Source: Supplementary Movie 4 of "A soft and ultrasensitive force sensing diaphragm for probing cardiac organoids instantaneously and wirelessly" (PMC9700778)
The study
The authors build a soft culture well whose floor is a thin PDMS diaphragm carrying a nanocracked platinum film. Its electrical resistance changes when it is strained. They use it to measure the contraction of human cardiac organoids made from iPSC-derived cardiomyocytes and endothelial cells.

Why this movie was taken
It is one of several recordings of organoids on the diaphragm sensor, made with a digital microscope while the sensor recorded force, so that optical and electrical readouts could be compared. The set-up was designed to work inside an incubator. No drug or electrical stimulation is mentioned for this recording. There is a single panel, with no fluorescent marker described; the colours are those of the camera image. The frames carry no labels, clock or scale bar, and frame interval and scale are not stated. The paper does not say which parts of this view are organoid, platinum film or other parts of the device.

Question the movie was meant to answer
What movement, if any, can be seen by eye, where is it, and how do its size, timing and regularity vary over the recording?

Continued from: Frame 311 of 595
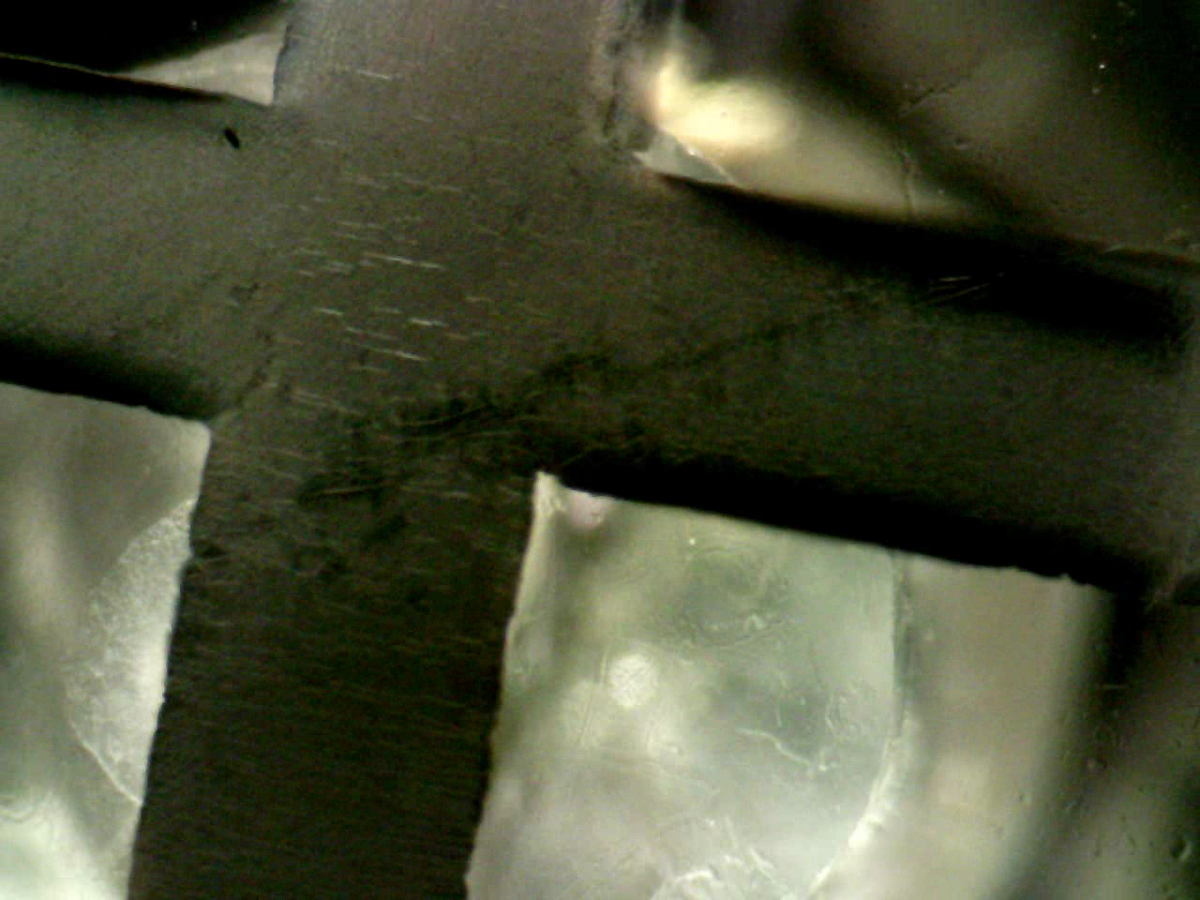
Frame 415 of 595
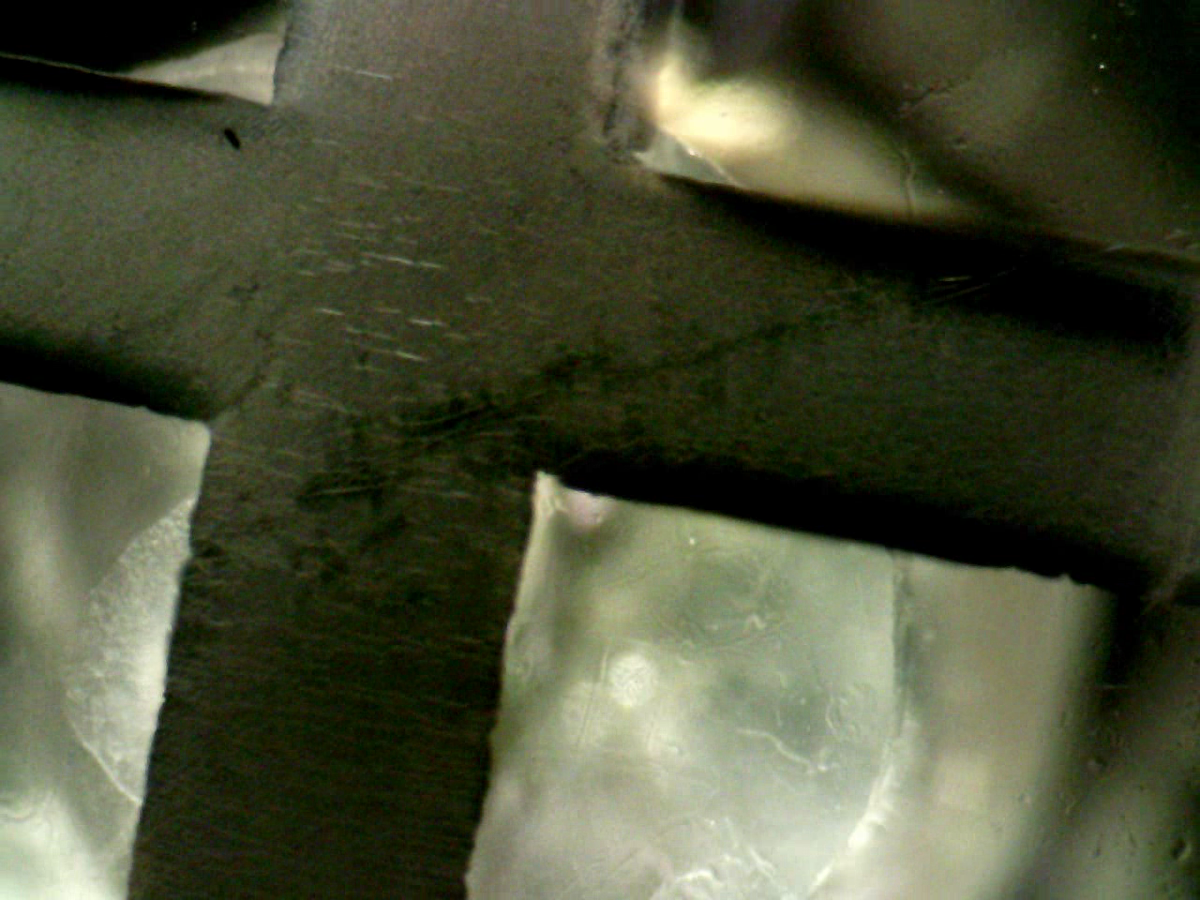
The organoid contracts twice in this stretch, at frames 401 to 404 and again from frame 414, with a rest between about frames 408 and 413. The spacing and the excursion match earlier beats, so its pacemaker activity has neither slowed nor skipped.

The device responds with the tissue. As the granular mass is pulled inward, the dark band above it brightens by about 6 to 7%, and it dims again in step with relaxation, whereas the lower stem of the band changes by only about 1%. A general change of lighting would affect both alike, so this part of the band probably tilts or bows where an organoid lies beneath it. The fine bright lines brighten only in proportion to the film around them and do not lengthen, so there is no visible sign of individual cracks opening. The movement should still strain a film attached there, but its resistance change has to be read from the sensor.

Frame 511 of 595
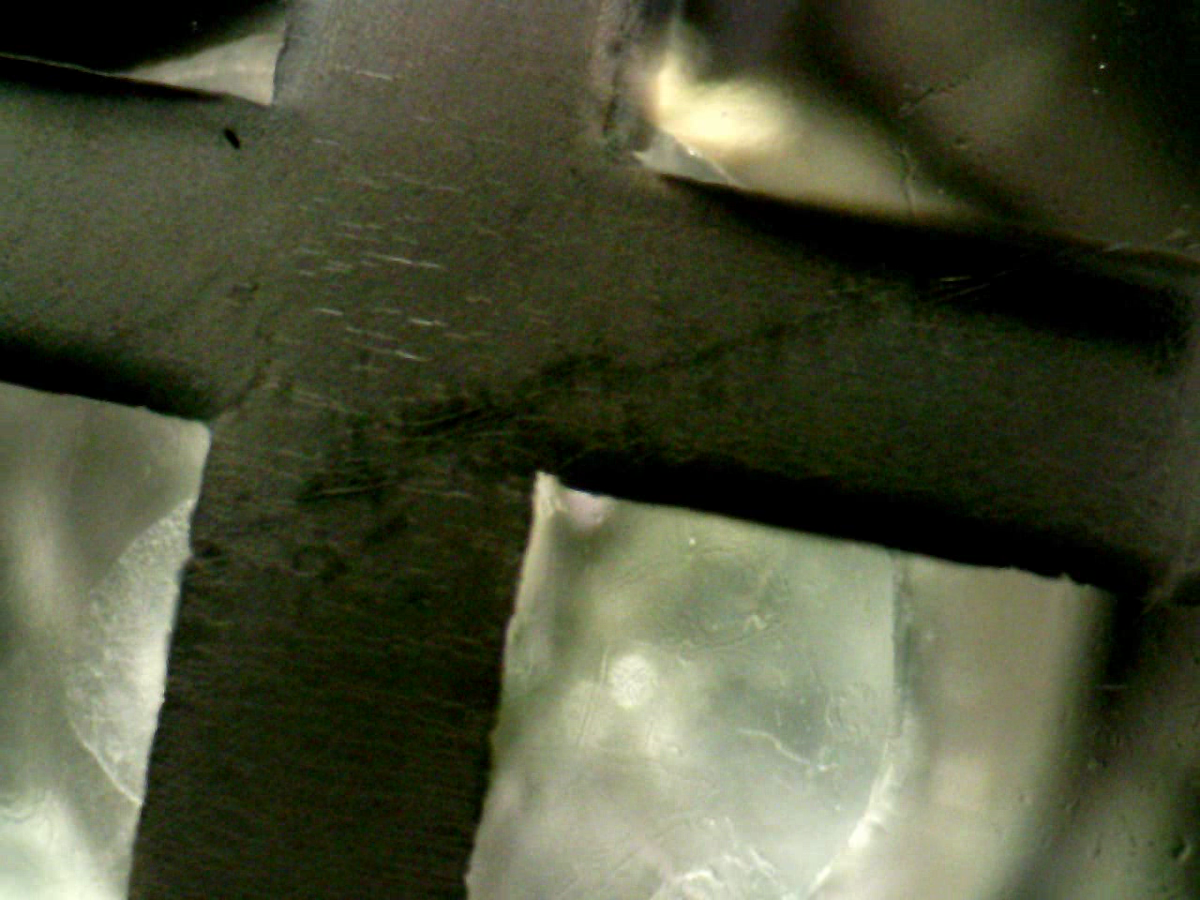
The organoid still beats with undiminished strength late in the recording. The granular mass comes back from a contraction in frames 497 to 500, rests to about frame 505, and is drawn in again from frame 507 to a peak at frames 508 to 510, before starting to relax at frame 511. The peak excursion remains about 3% of the visible width, as at the start, and contractions have continued to begin every 13 or 14 frames.

Steady size and timing imply that excitation, calcium release and energy supply are holding up, since fading calcium release would be expected to shrink the excursion and failing conduction to drop or split beats. Repeated inward pulls with full recoil also make it much more likely that the granular mass is living cardiac tissue or is attached to it; inert matrix would not move without a contractile partner. Which of its cells are cardiomyocytes and which endothelial cannot be told without labels.

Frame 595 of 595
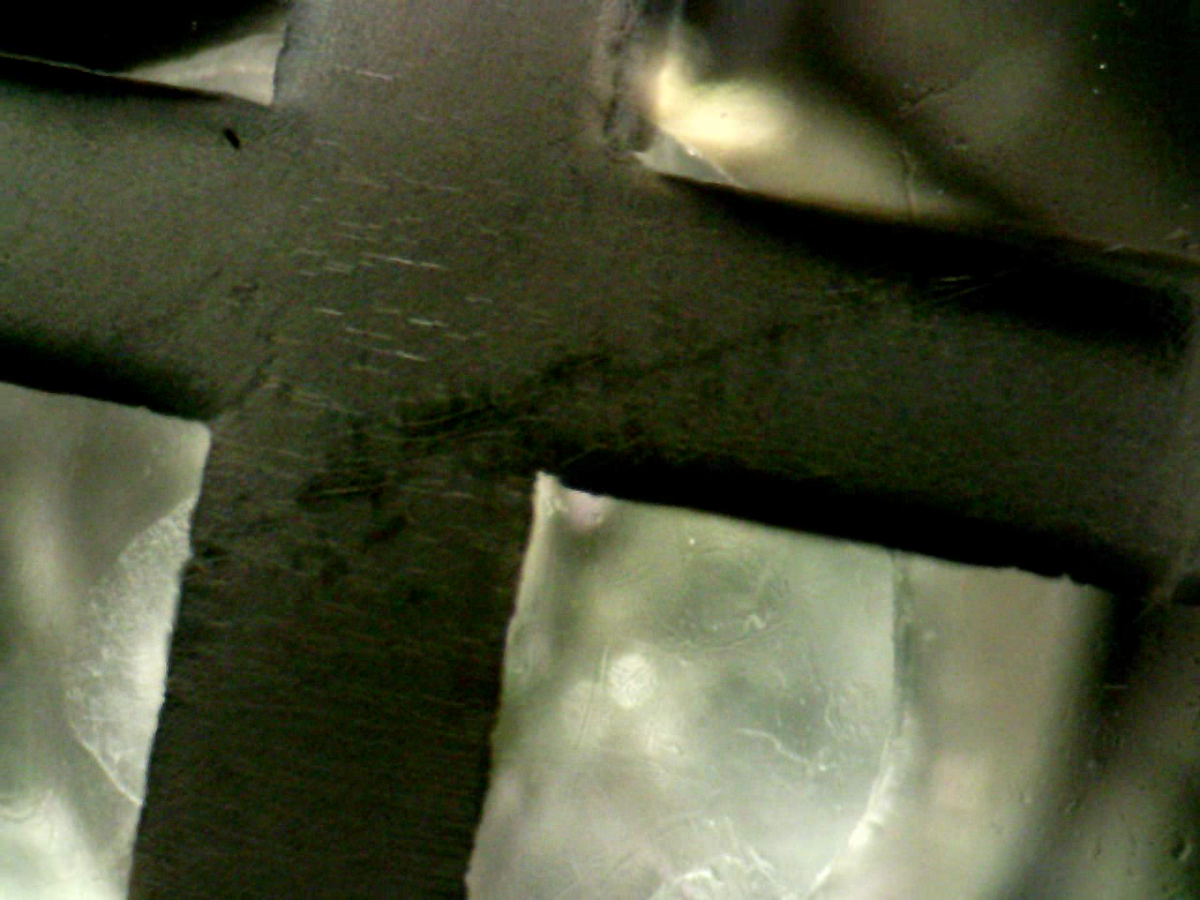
The organoid makes one last complete beat and the recording ends at rest. The granular mass lies still in frames 581 to 585, is drawn toward the dark band from frame 586 to a peak near frame 588, and has slid fully back by about frame 593, at the same resting position as early in the recording. The dark band brightens and dims with it.

Counting the contraction already under way at the start, the organoid has beaten 45 times, once every 13.3 frames on average, with every interval within a frame of that and peak movement varying by only about 3% from beat to beat. Such regularity fits one stable pacemaker driving well-coupled muscle, with no visible pauses, extra beats or fatigue. Unmentioned external pacing would look similar. Without the frame interval the rate cannot be turned into beats per minute, and with most of the organoid probably hidden, the visible edge may understate how far it shortens.

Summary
In cardiac organoids, iPSC-derived cardiomyocytes fire action potentials, calcium rises, and myosin pulls on actin. Gap junctions let the cells shorten together and tug on their support. On this device the pull should strain the nanocracked platinum film and raise its resistance.

In this movie the organoid beats throughout. The granular mass beside the dark band is drawn toward the band's edge and slides back 45 times, counting one contraction already under way at the start. Each beat rises in two to three frames, holds for about three, falls over four to five, and is followed by a rest of about five. The middle of the mass moves most, about 3% of its visible width, while the ends of its border move little or not at all. The part of the band above brightens by 6 to 7% with each contraction, probably because it tilts or bows. The resting position does not drift, so no contracture, compaction or detachment is apparent.

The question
Small movement is visible, chiefly in the middle of the granular mass, with weaker shifts in the band and the neighbouring opening at the same time. Peak movement is about 3 pixels and varies by only about 3% from beat to beat. Contractions begin every 13 or 14 frames, 13.3 on average, with none missed and no trend in size. The stripes in the kymograph are this rhythm, seen as brightness because its line lies away from the moving tissue. Since the frame interval is unknown, a rate in beats per minute cannot be given. The companion recordings labelled strong and weak show larger movement (about 8 to 11 pixels) and smaller movement (about 1 pixel), so this one, labelled normal, lies between them, if the magnifications are similar. Force cannot be read from these images.

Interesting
1. The rhythm is almost clock-like. One dominant pacemaker region with strong coupling is the likeliest cause, though unmentioned pacing would look similar. Clusters of human embryonic stem-cell cardiomyocytes in other work had mean intervals of 0.75 to 3.9 seconds (PMC8178324). Confidence in the regularity is high, in its cause moderate. Record voltage or calcium with known frame timing, and test an If blocker such as ivabradine.

2. The band brightens only where the tissue probably lies beneath it, and its bright lines brighten in proportion to the film around them. Tilting or bowing is more likely than visible crack opening; confidence is moderate. Compare band brightness with the resistance trace beat by beat, then stop contraction with blebbistatin, which inhibits myosin II and uncouples contraction from excitation (PMC13481002). Both signals should vanish while action potentials continue.

3. The middle of the mass moves while the ends of its border stay nearly still. Firm attachment at the ends, or shortening toward a centre hidden behind the band, could do this; confidence is low to moderate. Image from the other side, and stain for cardiac troponin T and CD31 to see where muscle and endothelium lie.

